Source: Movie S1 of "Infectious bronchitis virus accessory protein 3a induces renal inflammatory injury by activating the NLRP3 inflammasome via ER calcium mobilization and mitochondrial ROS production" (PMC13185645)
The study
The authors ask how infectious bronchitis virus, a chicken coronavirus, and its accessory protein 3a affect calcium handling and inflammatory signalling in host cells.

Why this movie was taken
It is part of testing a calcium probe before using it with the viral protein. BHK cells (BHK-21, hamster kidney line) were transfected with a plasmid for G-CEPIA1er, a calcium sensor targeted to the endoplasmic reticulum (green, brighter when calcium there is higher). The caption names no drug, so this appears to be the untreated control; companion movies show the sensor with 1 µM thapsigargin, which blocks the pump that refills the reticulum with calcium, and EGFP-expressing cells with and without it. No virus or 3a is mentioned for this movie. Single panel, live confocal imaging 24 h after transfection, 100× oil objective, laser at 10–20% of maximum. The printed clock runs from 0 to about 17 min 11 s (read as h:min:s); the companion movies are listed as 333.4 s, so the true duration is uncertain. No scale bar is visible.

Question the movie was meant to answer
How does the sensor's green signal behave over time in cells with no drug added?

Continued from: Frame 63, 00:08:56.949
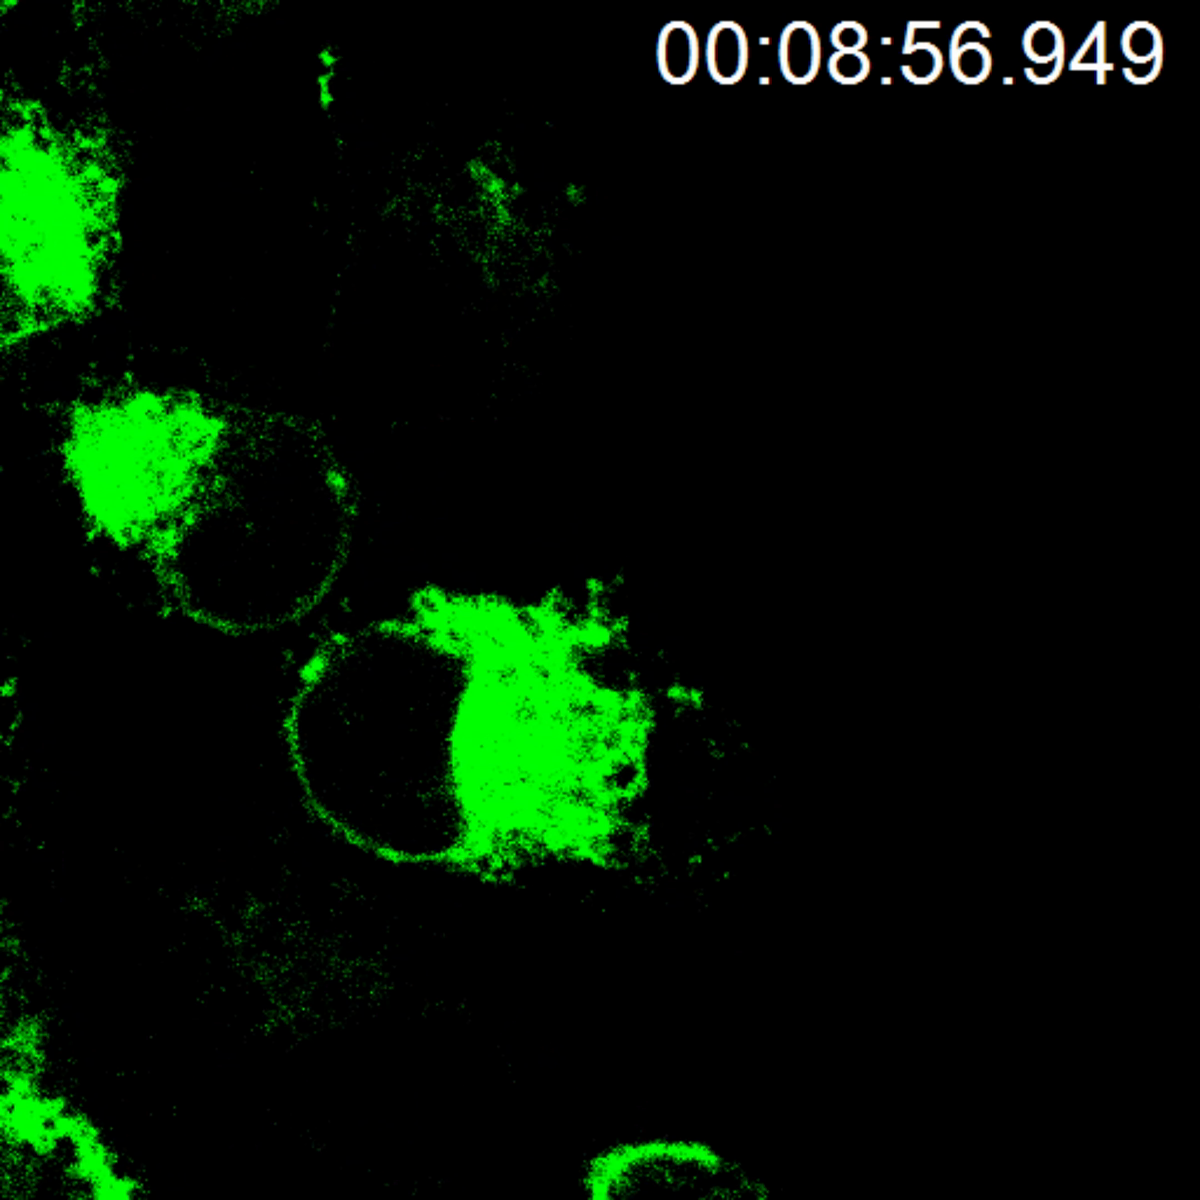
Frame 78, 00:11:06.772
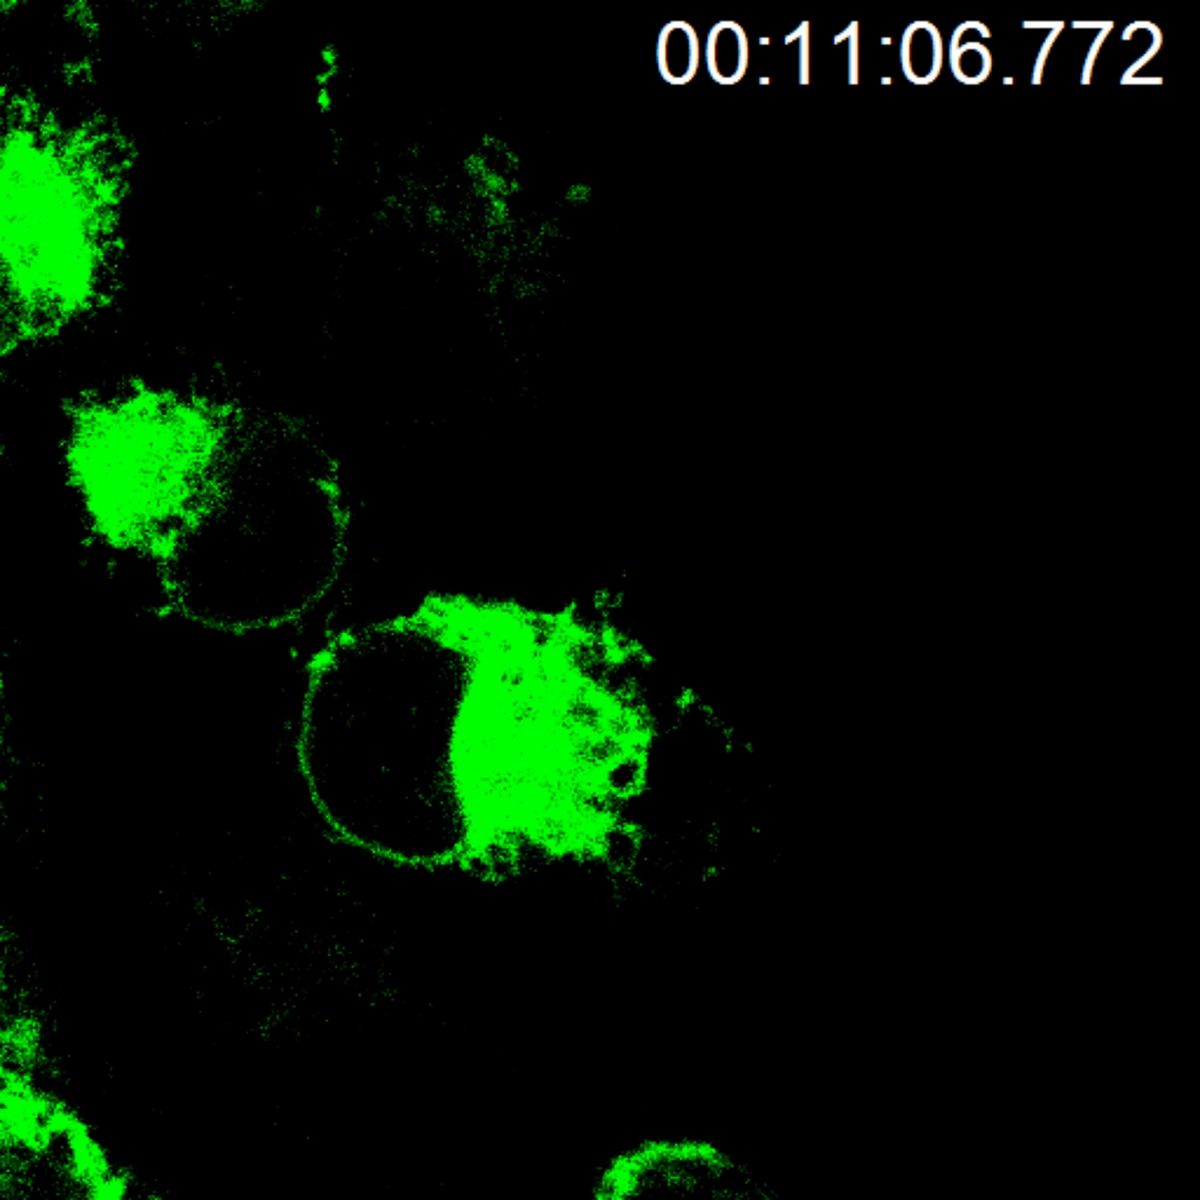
The stores still show no release over these 130 s. The larger cell's ER beside its nucleus stays saturated, its nuclear envelope stays continuous, and the arc facing the smaller cell even becomes a little clearer. The smaller cell's ER mass and envelope hardly weaken now, while the sparse neighbour below the larger cell loses more than half of its remaining signal and the cell at the bottom edge also dims. Such different behaviour in neighbouring cells argues against one common calcium loss; parts of these cells probably leave the focal plane, and the sparse cell lies so close to the display's black level that a small loss looks large. By 11 min the stores have not emptied, which fits SERCA keeping pace with leak, though saturation could still hide a modest loss.

The larger nucleus continues to narrow, by about 5% here: its far side draws inward while the side against the ER mass stays in place. A whole-cell drift would move both sides, so the nucleus is probably changing shape slightly, or a slow focus change is cutting a smaller section.

The ER ring persists throughout with only small changes of outline, strengthening the case for an enclosed organelle or vacuole. Around it the outer ER opens more gaps, and the corner facing the smaller cell smooths into a taper along the envelope, consistent with continued membrane remodelling.

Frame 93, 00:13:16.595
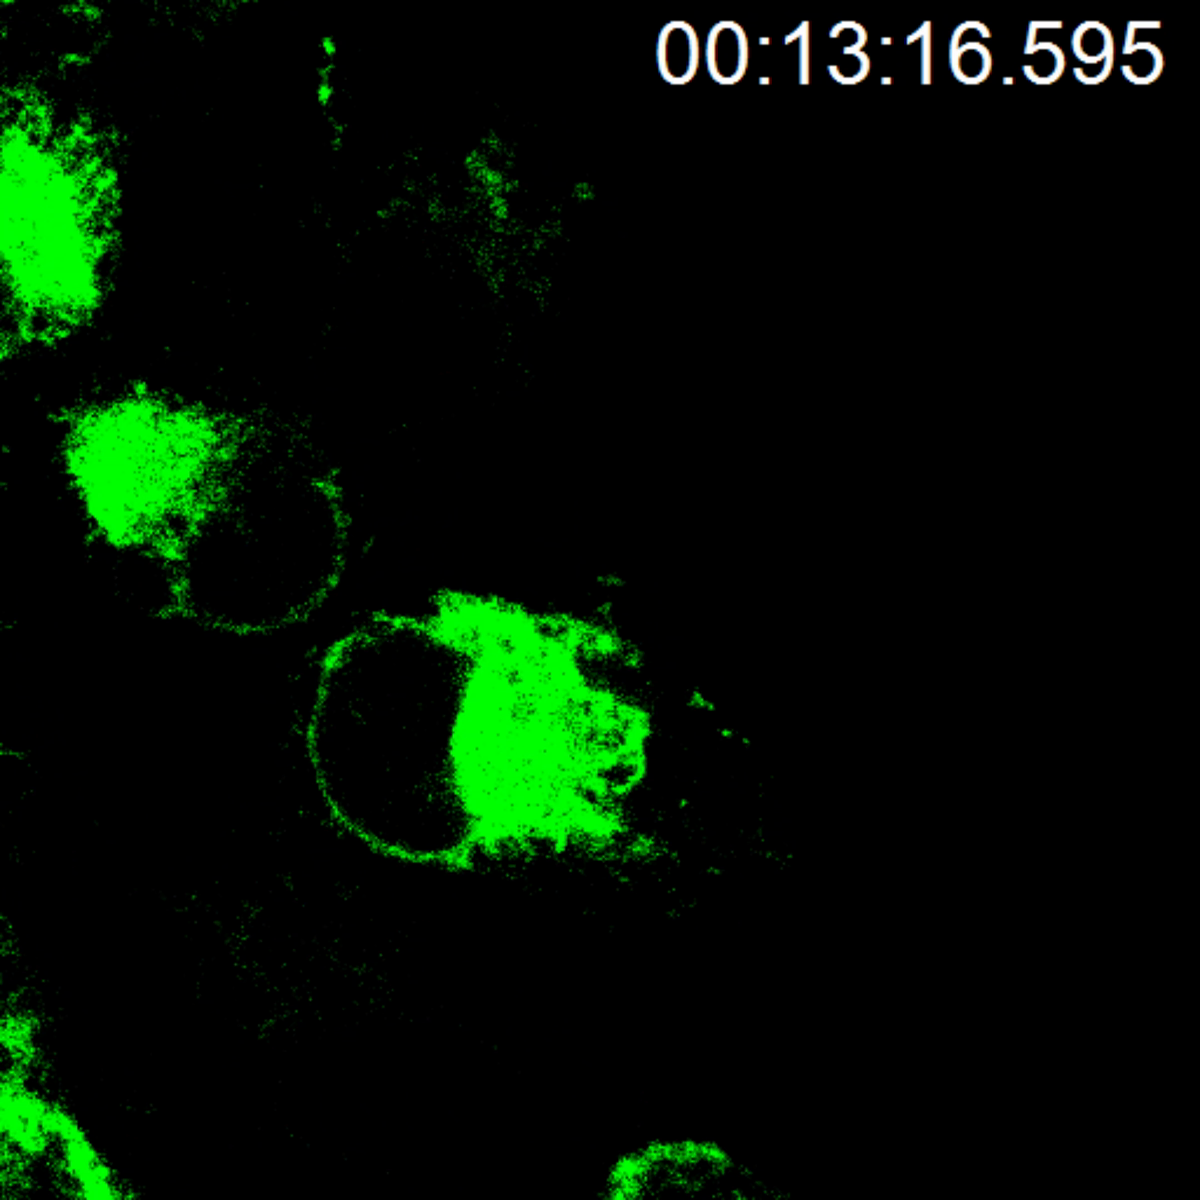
The stores still hold their calcium, with no step or dip in sensor signal over these 130 s. The larger cell's ER beside its nucleus stays largely saturated, though its upper part speckles a little more, and its nuclear envelope remains continuous. The smaller cell's envelope and the dim neighbour below keep fading slowly. This uneven, gradual loss still fits bleaching plus small focus or shape changes, with SERCA presumably offsetting the leak.

The larger cell's peripheral ER changes most. From about 12 min, a cleft deepens between its upper arm and the middle of the mass, probably as tubules and sheets rearrange or leave the focal plane. The persistent ring flattens and ends as a cluster of irregular gaps, so the enclosed organelle or vacuole I inferred may have moved or deformed. The patch on the envelope spreads thinner along it, supporting membrane redistribution rather than local calcium uptake. The nucleus narrows slightly further from its far side.

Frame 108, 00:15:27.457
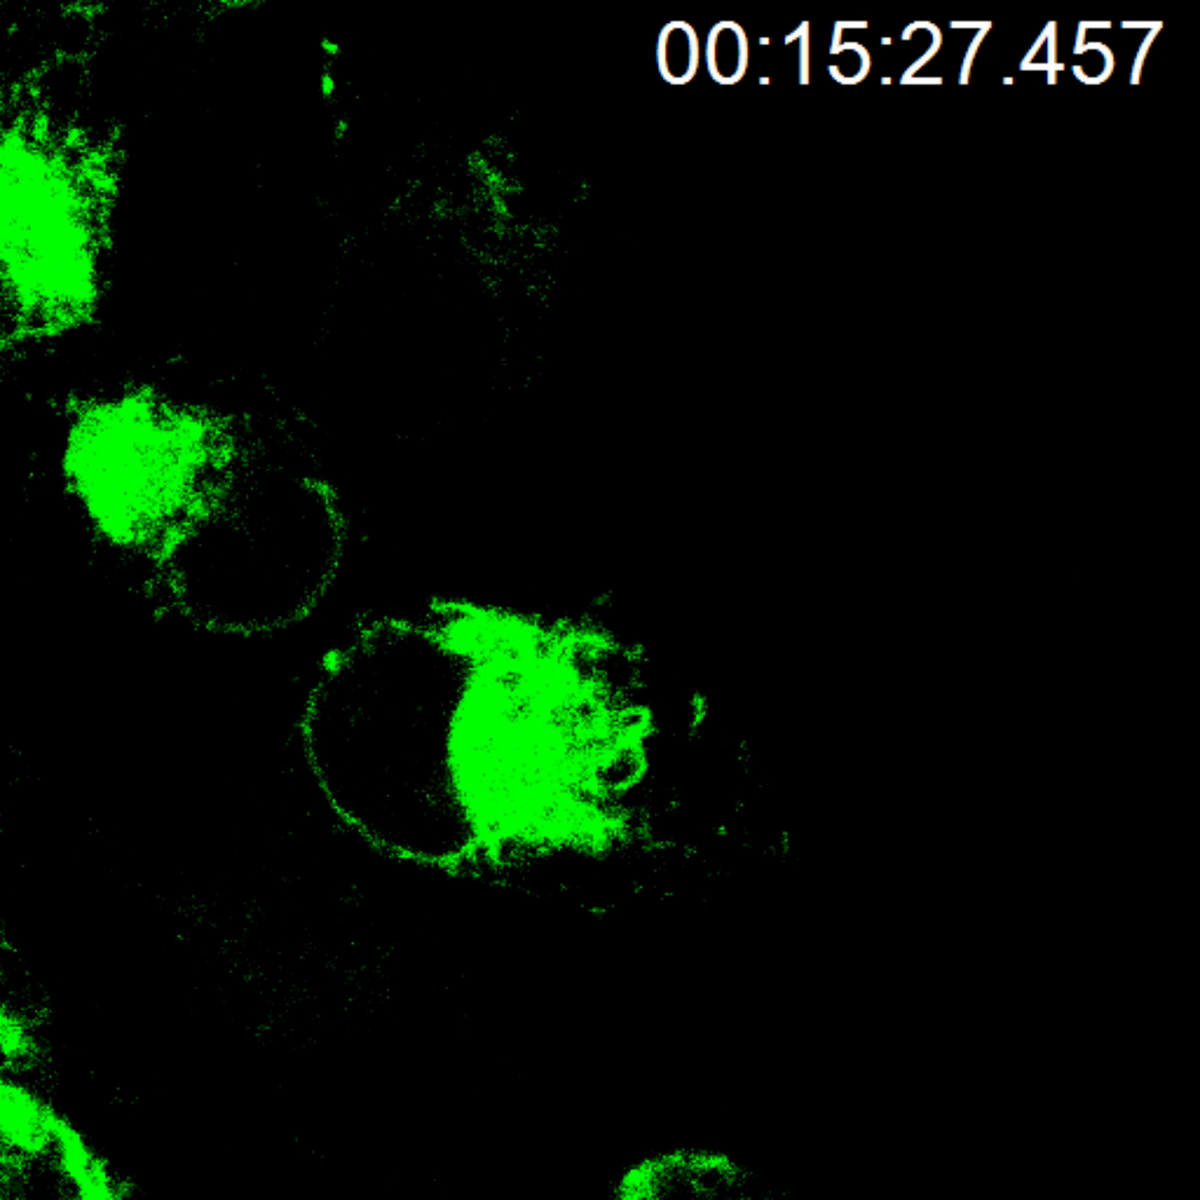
The stores still hold their calcium over these 130 s. The dense ER beside the larger cell's nucleus stays mostly saturated, with no step or dip in sensor signal, as expected if SERCA keeps offsetting the leak. The larger cell's nuclear envelope now thins and turns grainy, especially between its patch and the ER mass, continuing the slow, uneven loss that fits bleaching plus small focus changes.

The patch I described as spreading along that envelope reverses course: by about 14 min it rounds up into a compact dot that persists while the envelope beside it fades. Probably a small fold or cluster of ER membrane is drawing together there; a selective calcium rise is less likely in a continuous lumen.

At the outer margin, the gaps merge again into a single ring by about 14 min, and it persists, so the enclosed organelle or vacuole I inferred probably remained nearby. The cleft below the upper arm becomes shallower late on, and the nucleus stops narrowing.

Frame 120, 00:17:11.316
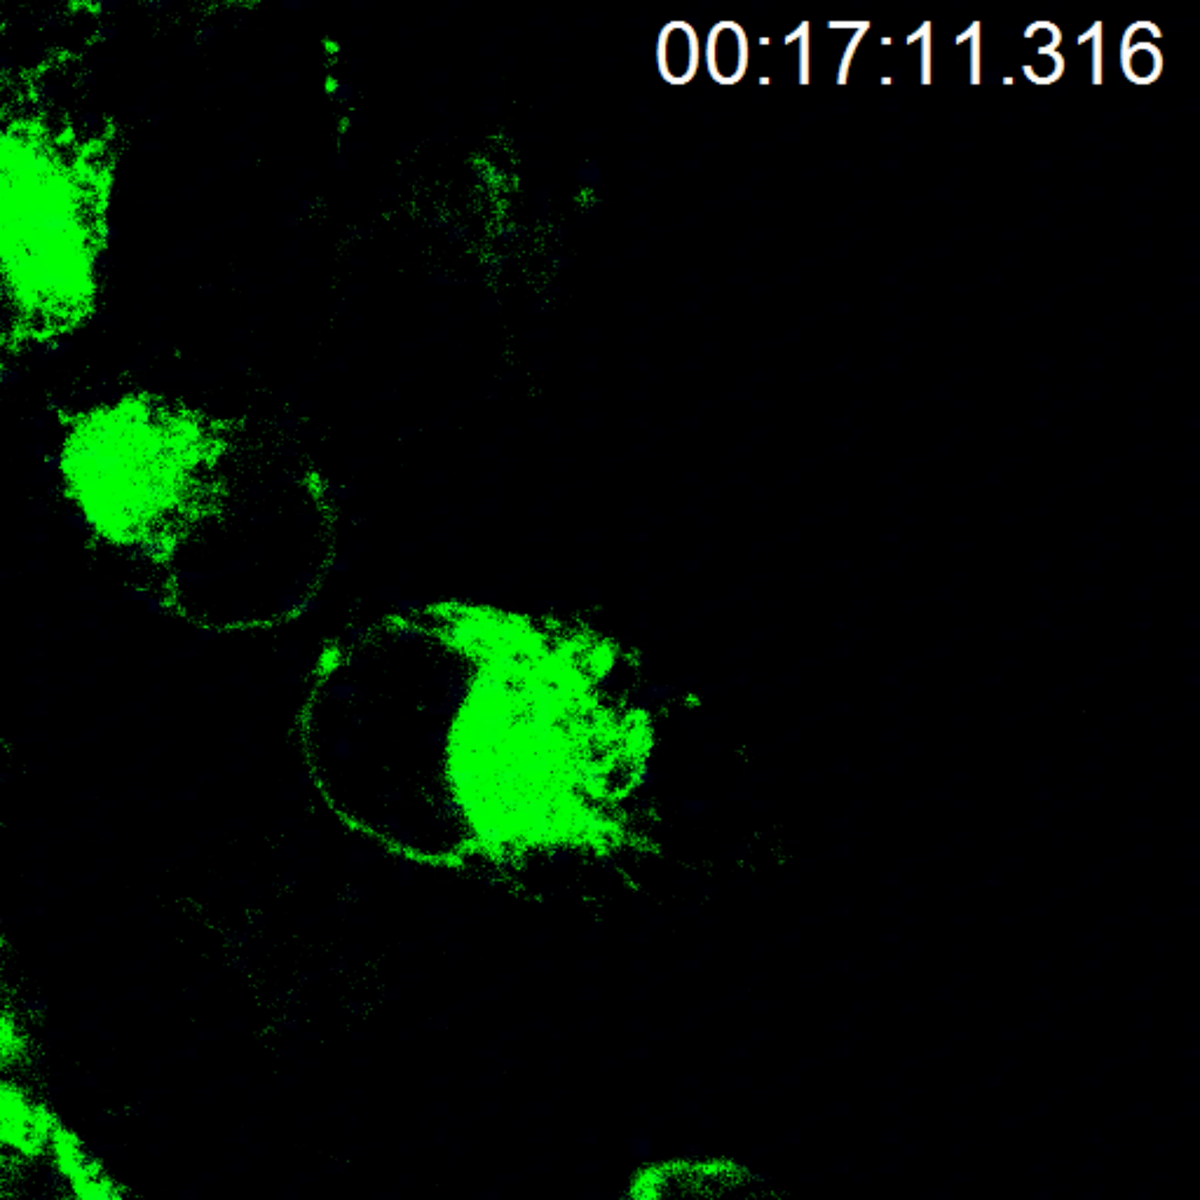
The ER stores end the recording still loaded: over these last 104 s the larger cell's ER beside its nucleus stays mostly saturated, with no step or dip, and the field's sensor signal barely falls. Across the whole movie the baseline is an uneven fade without abrupt emptying: the field's displayed signal drops by about 38%, roughly 27 points of it before 6:47, and much more slowly afterwards. A store kept filled by SERCA against its leak would fit, and a loss that slows this way is not the progressive emptying expected without the pump. Saturation still prevents ruling out a modest loss.

The smaller cell's envelope weakens a little more and its far side shifts slightly inward, while the larger cell's lower envelope arc stays clear, even slightly thicker late on. Bleaching cannot restore signal, so the thinning I noted earlier there probably owed something to focus or membrane position.

ER remodelling continues. The envelope dot elongates along the nuclear rim, the upper arm smooths into a taper against it, and outer ER gathers into a knob above a reopening notch. The outer ring becomes partly crossed by ER, while the separate piece beyond it shrinks to a speck, perhaps leaving focus.

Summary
The ER of these BHK cells stores calcium: SERCA pumps load it while leak pathways drain it, and the G-CEPIA1er sensor brightens as lumenal calcium rises. At clock 0, two central cells and one at the field edge show intense sensor signal, in the central cells in ER packed beside the nucleus and in the continuous nuclear envelope. Throughout the clocked 17 min, no cell shows an abrupt drop or transient dip. Signal instead fades unevenly, by about 27% of the field's displayed total before 6:47 and only about 11 points more by the end. The smaller cell's envelope is grainy along its upper arc by about 3.5 min and broken there by about 7 min, and the sparse neighbours lose most of their faint signal, while the larger cell's ER beside its nucleus remains mostly saturated at 17 min. One cell at the field edge brightens over the first 6 min, so bleaching cannot be the whole story; focus or shape change contributes, and slow calcium loss is possible. The ER keeps remodelling: gaps open in the larger cell's outer network, a ring around a sensor-free space forms by about 7.5 min, breaks up near 13 min and re-forms by about 14 min, and the larger nucleus narrows by about 18% between about 4 and 13 min.

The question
Partly answered. Without apparent drug, the sensor signal persists but declines, fastest early, with no sudden emptying. The 0, 6:47 and 17:11 frames show this best: the larger cell's dense ER stays bright, while the smaller cell's envelope and the sparse neighbours fade. The companion thapsigargin movie is clearly different: its field loses about half of its signal in 80 s, its ER becomes beaded into rounded vesicles, and almost nothing is left by 17 min. That contrast fits SERCA balancing leak here, and a minutes-scale emptying fits the leak of 5–6 µM per second estimated in HEK-293 cells (PMC10083721). Saturation could hide a partial calcium fall in the dense ER, the display's black level exaggerates loss in the sparse cells, and a single-wavelength sensor cannot separate calcium loss from bleaching or focus drift. Unsaturated cells in the untreated EGFP companion hardly fade over the same clock, so bleaching is not inevitable, although its illumination may have differed. All these movies' clocks run to about 17 min although the companions' captions list 333.4 s, so the absolute rate stays uncertain; the relative comparison does not depend on it.

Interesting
Sensor-rich ER is packed on one side of the nucleus in both central cells, and the larger nucleus is flattened against it. Strong sensor expression may cluster ER, or BHK cells may normally be polarised this way. The arrangement is clear, the cause uncertain; comparing low expressers and untransfected cells stained for an ER protein would test it.

Both nuclei shrink in outline as their envelopes fade, each from the side away from its ER mass. A focal plane sliding off the widest part of the nuclei would explain both, and would make some of the fade optical; real shrinkage would point to cell stress under imaging. A nuclear dye and z-stacks would decide.

The larger cell's outer ER surrounds a sensor-free space for much of the time from about 7.5 min to the end. It could be an endosome, lysosome or vacuole held by ER contacts. I am moderately sure that something excludes the ER, less sure it is one lasting object; organelle markers would help.

The larger nuclear envelope carries a patch that spreads by 13:16 and is compact again by about 14 min, perhaps a membrane fold or ER junction. A local calcium rise seems unlikely, but confidence is low. A calcium-insensitive ER marker imaged alongside the sensor would separate membrane from calcium.

